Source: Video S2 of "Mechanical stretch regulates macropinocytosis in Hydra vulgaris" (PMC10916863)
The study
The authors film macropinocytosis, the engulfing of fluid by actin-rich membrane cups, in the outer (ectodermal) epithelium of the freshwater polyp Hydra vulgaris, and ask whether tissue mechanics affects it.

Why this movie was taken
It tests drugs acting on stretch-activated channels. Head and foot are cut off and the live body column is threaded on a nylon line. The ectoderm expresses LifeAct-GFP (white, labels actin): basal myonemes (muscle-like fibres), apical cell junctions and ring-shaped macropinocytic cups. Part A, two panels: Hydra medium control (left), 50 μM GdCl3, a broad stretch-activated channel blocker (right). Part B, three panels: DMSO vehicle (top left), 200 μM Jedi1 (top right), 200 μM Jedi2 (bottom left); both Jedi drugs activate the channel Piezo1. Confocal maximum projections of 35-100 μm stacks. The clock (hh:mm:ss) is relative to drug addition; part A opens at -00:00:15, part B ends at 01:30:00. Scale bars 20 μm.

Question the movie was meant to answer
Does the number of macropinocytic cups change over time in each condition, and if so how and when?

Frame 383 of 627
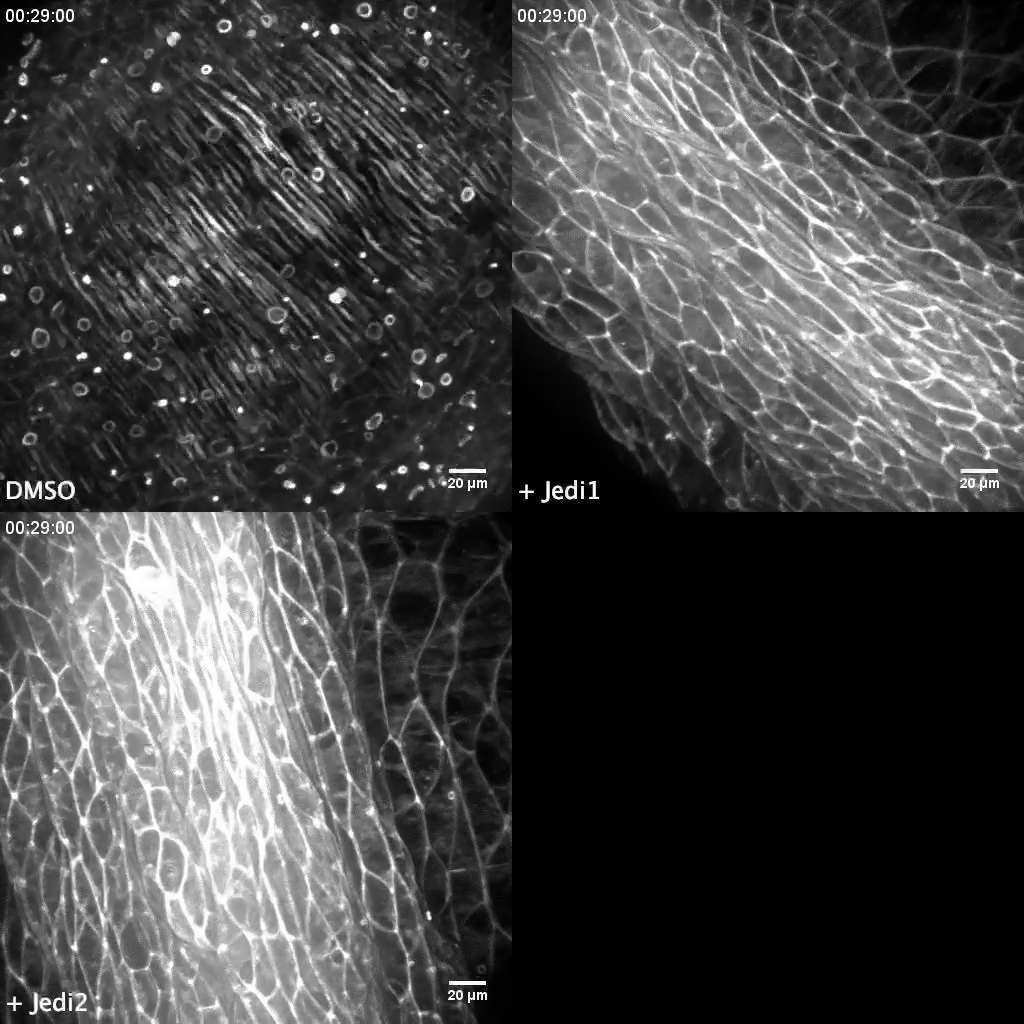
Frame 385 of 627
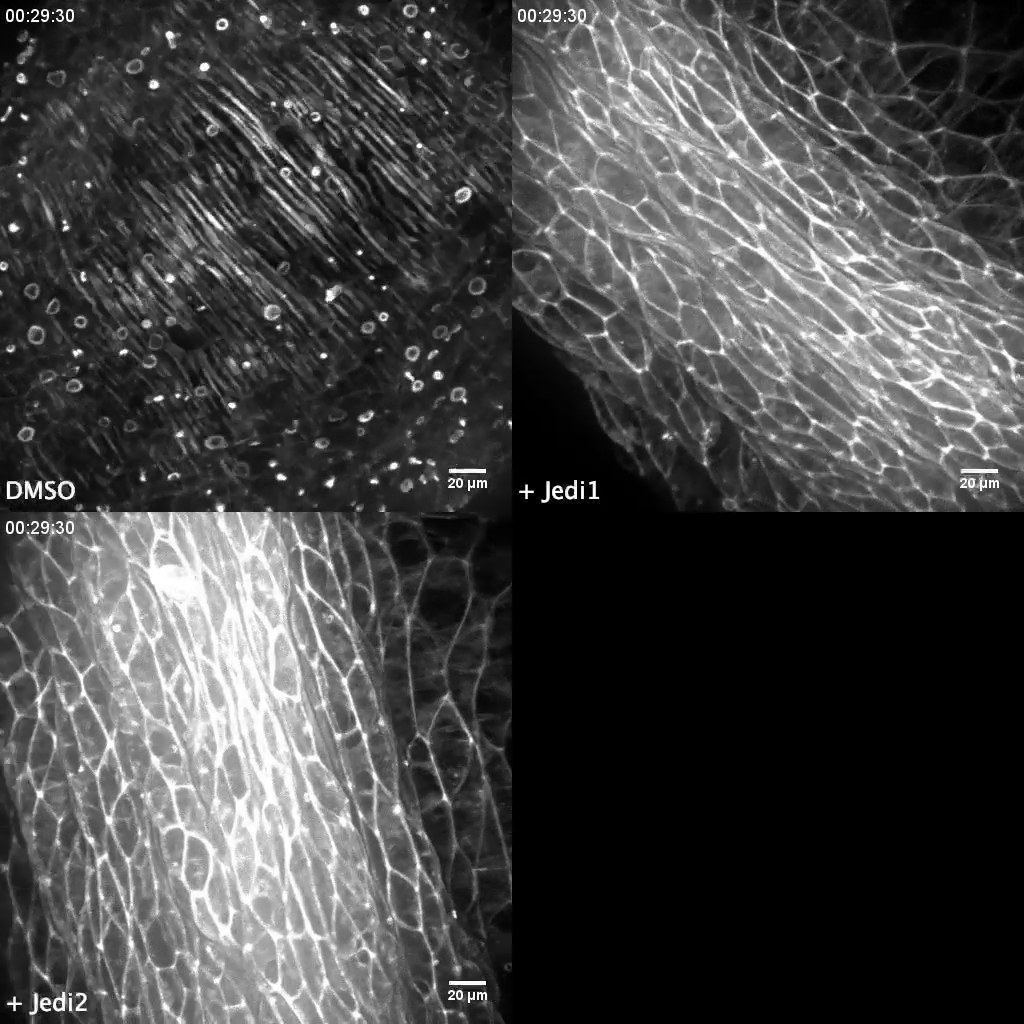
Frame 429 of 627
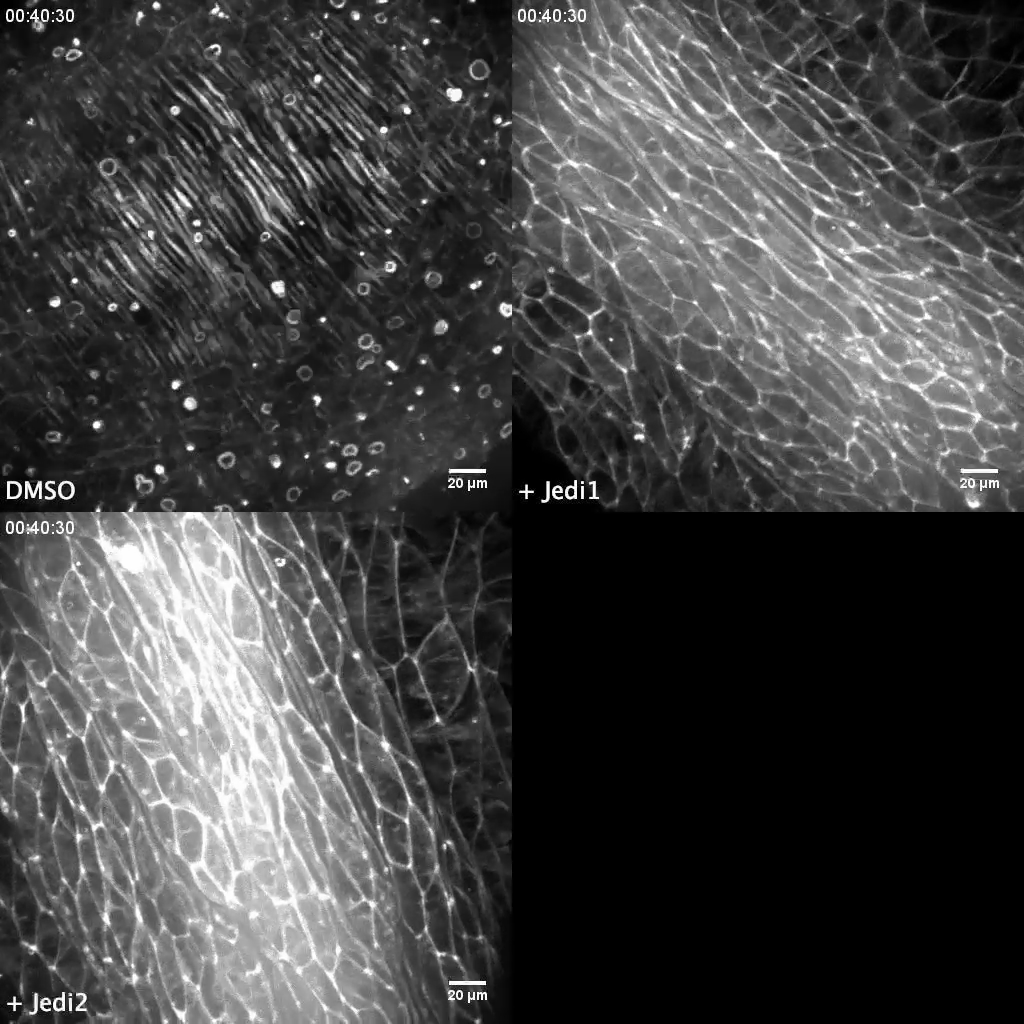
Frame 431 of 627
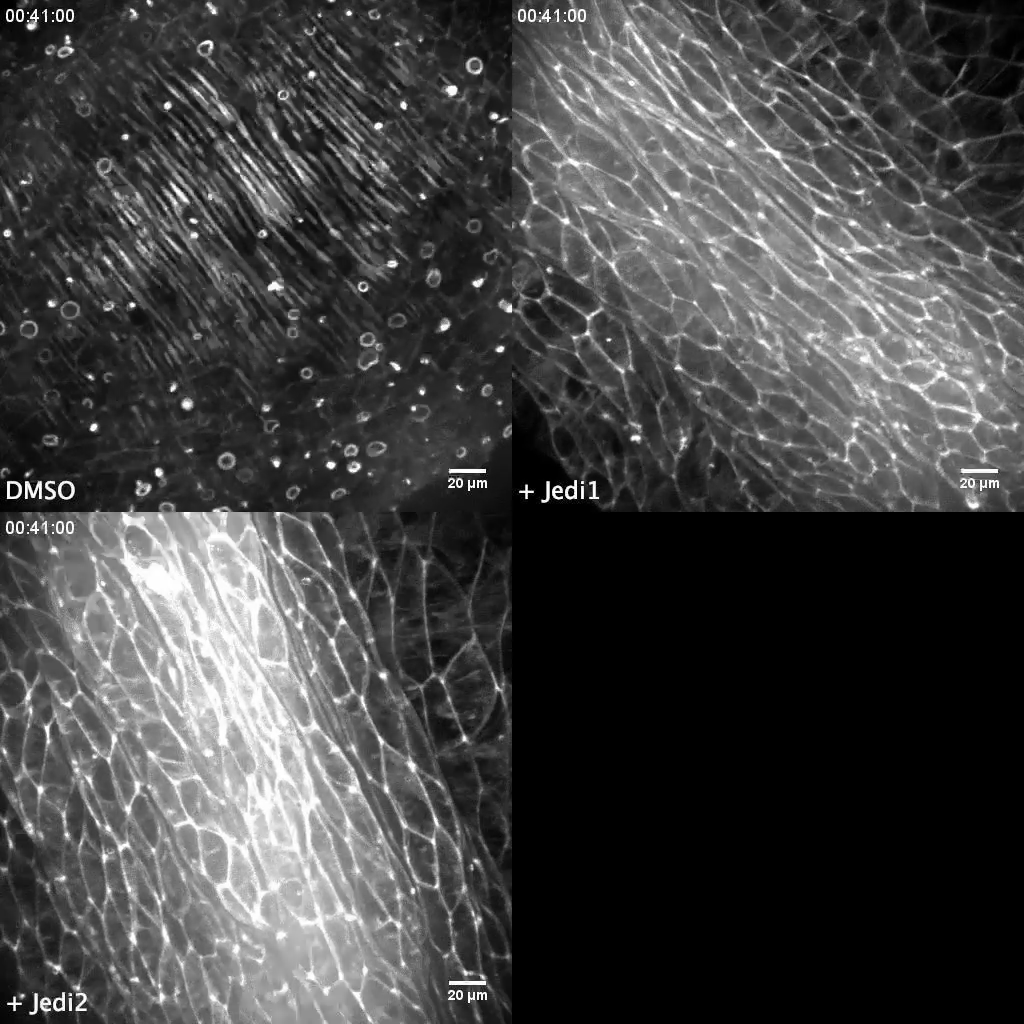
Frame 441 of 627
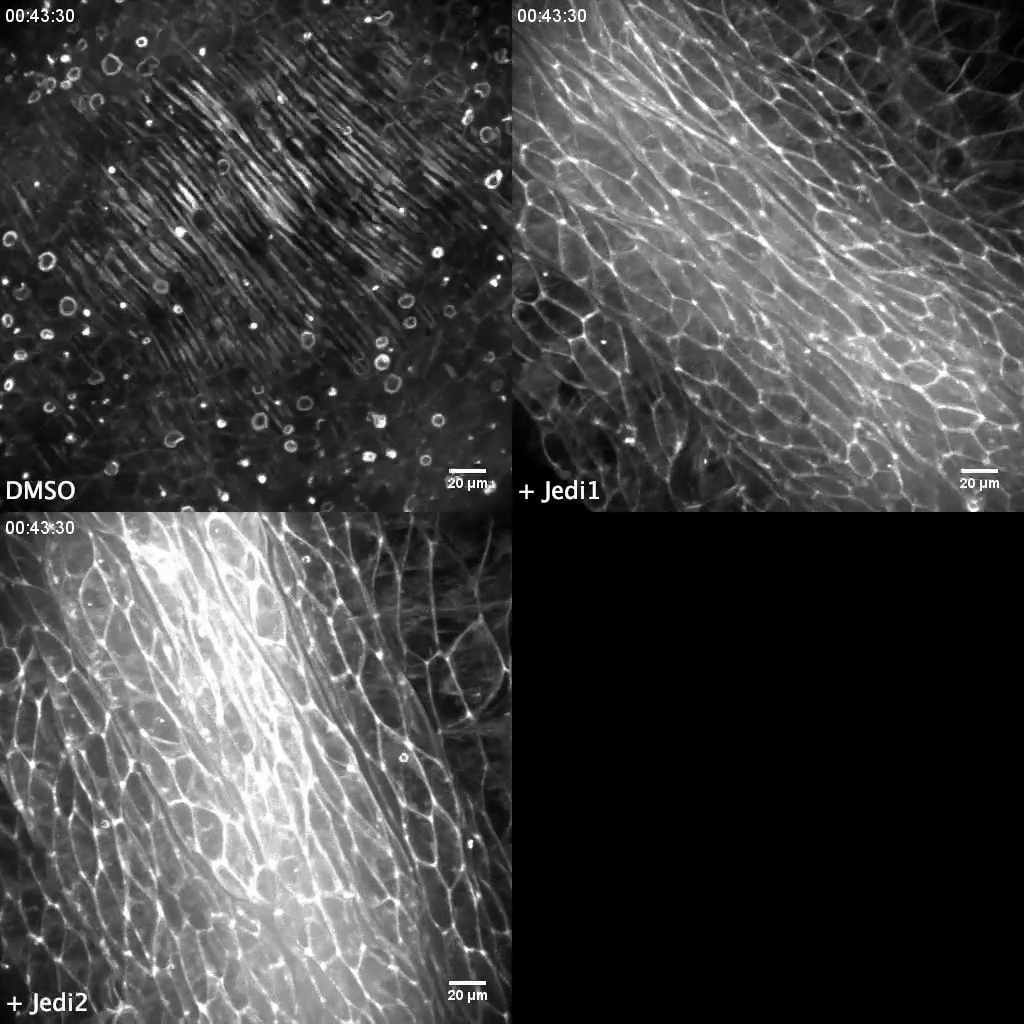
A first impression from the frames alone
Bright actin dots accumulate at cell vertices in Jedi-treated tissue while cups are suppressed. Seen: from about 25-30 minutes many three-cell corners in Jedi2 carry compact bright dots, clear at 33:30-1:02 and still present at 90 minutes. They are not conspicuous in the same tissue at 5:00. The notes do not describe them. Inference: sustained tension or channel activity may reinforce tricellular junctions and take up actin that is no longer used for cups. Vertices in other epithelia are known to concentrate tension. These dots could also be miscounted as closing cups, inflating the late Jedi2 'escape'. Overlapping membranes in a contracted sheet could mimic them.

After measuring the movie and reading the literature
Cell-corner actin stands out after Jedi drugs
In one Hydra sample for each of two drugs meant to open stretch-sensitive channels, the actin along cell borders dims over an hour while many cell corners stay bright, giving long-lived corner dots that are mostly not closing engulfment cups.

Untested first: there are no single slices, no replicate Jedi movies and no junction or myosin marker, so the cause and part of the geometry stay open. One control comparison went against the claim: with one detection setting for all panels, Jedi2's late corner level is no higher than DMSO's.

Hydra's outer skin is a sheet of cells outlined by actin. With Jedi1 or Jedi2 the body column contracts and actin cups disappear. The first reader saw bright dots at cell corners later, and suspected gathering of spare cup actin, or dots mistaken for cups.

The dots are there in both Jedi panels. Meeting lines alone give a corner-to-edge ratio of about 1.4. Detections above 2 rise in Jedi1 from 9 of 88 around drug addition to 71 of 174 at 56-60 min, and in Jedi2 from 1 of 77 to 18 of 89, with vertices recurring between frames. With a common setting the ratio rises in Jedi1 and Jedi2 from about 20 to 55 min and stays flat in DMSO. Jedi1 is the solid case, Jedi2 the weak one.

The change is mostly loss at borders. In Jedi1, borders fall by about 24% and corners by 12%; in Jedi2, borders fall by 13% while corners stay level. So 'accumulate' should read 'retain while borders dim'. Corners do not gain absolute signal, and transfer from cups is not supported.

The dots are not closing cups. Of those chosen at 45:30, 26 of 26 in Jedi1 and 9 of 9 in Jedi2 still tracked were bright 4 min later, against 25% of 40 DMSO blobs, mostly cups. Cups live about 109 s. Open rings do reappear in Jedi2 by 90 min.

Why corners keep actin is unknown. Drosophila tricellular junctions focus F-actin under force, the nearest known work, yet the inflated spheroid shows no conspicuous dots, at lower resolution. Calcium is neither implicated nor excluded: one set of traces returns near baseline by 10 min, another stays raised longer. Contraction and off-target action, which the authors acknowledge, remain open, as does exaggeration by thick projections.

The paper's text does not describe the dots. Fig. 2E shows them at one hour, from the experiment this movie represents; Fig. S4B ends at 10 min; Fig. 4 and the review file, in the part read, do not address them. What is left as new is a small, unreported example, in one animal per drug, of a known kind of junctional behaviour.

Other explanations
(1) Projection geometry and display (vertical corner actin in thick, tilted, contracted tissue, falling haze, Jedi2 saturation), 25%: would be decided by single slices; cannot be run here.
(2) Simple line overlap or cell elongation, 10%: the null is about 1.4 even with 2.5x stretch, and Jedi cells were elongated before the drug with low ratios; depth overlap is not modelled.
(3) As upstream cause, prolonged contraction, off-target action of 200 uM drug, wounding or light rather than Piezo: more likely than not, but untested; the authors themselves allow contraction and off-target effects.
(4) Tension recruits actin to corners, about 15% as the cause: inflation shows no conspicuous dots, at low resolution.
(5) Calcium as cause: open. Fig. S4A traces peak at 3-4 min and return to near baseline by 10 min, but Fig. 4B shows Jedi signals still above DMSO and fluctuating to about 30 min after drug, so timing does not exclude it.
(6) Closing cups, 3% for most dots: rejected by persistence. Open rings exist in Jedi2 at 90 min, so the late return is not only dots; whether manual counts included dots is untested.

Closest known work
PMC11888364 (opened in passages), nearest: Drosophila embryo; contractile force focuses F-actin and recruits Fimbrin at tricellular junctions, scored with a TCJ/BCJ ratio like the one here. Left as new: a cnidarian epithelium, Jedi treatment, a slow change over tens of minutes driven by edge dimming, described in one animal per drug.
PMC12448316 (opened in passages): Xenopus; active Mrtf moves F-actin from tricellular to bicellular junctions, the opposite direction.
PMC5576072 (opened in passages): Hydra Lifeact-GFP, apical junction remodelling in buds; no vertex enrichment in the passages found.
PMC6894751, PMC12505278, PMC10244755: search openings only, not opened. No paper on Jedi or Piezo1 and vertex actin was found, a search limited to titles and abstracts of open papers.

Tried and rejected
Against the reading: Jedi2 late level not above DMSO at the common threshold; DMSO medians of 1.66 before vehicle and 1.57-1.71 in several 85-90 min frames; Jedi2 strict-threshold trend not significant; including saturated sites lowers Jedi2 to about 1.2 at 15-25 min; some GdCl3 frames reach 1.8-1.9 and HM control 1.7-1.8 from 5-42 sites, cups included. Vertex signal in Jedi1 falls 12%, against 'accumulate'. My earlier statement that calcium timing argues against calcium was too strong and is withdrawn.
Methods dropped: optical-flow tracking gave no output. Tracked ratios peak at the seed frame by selection, so they are not used as evidence of a rise. P values from vertices of one animal do not generalise.

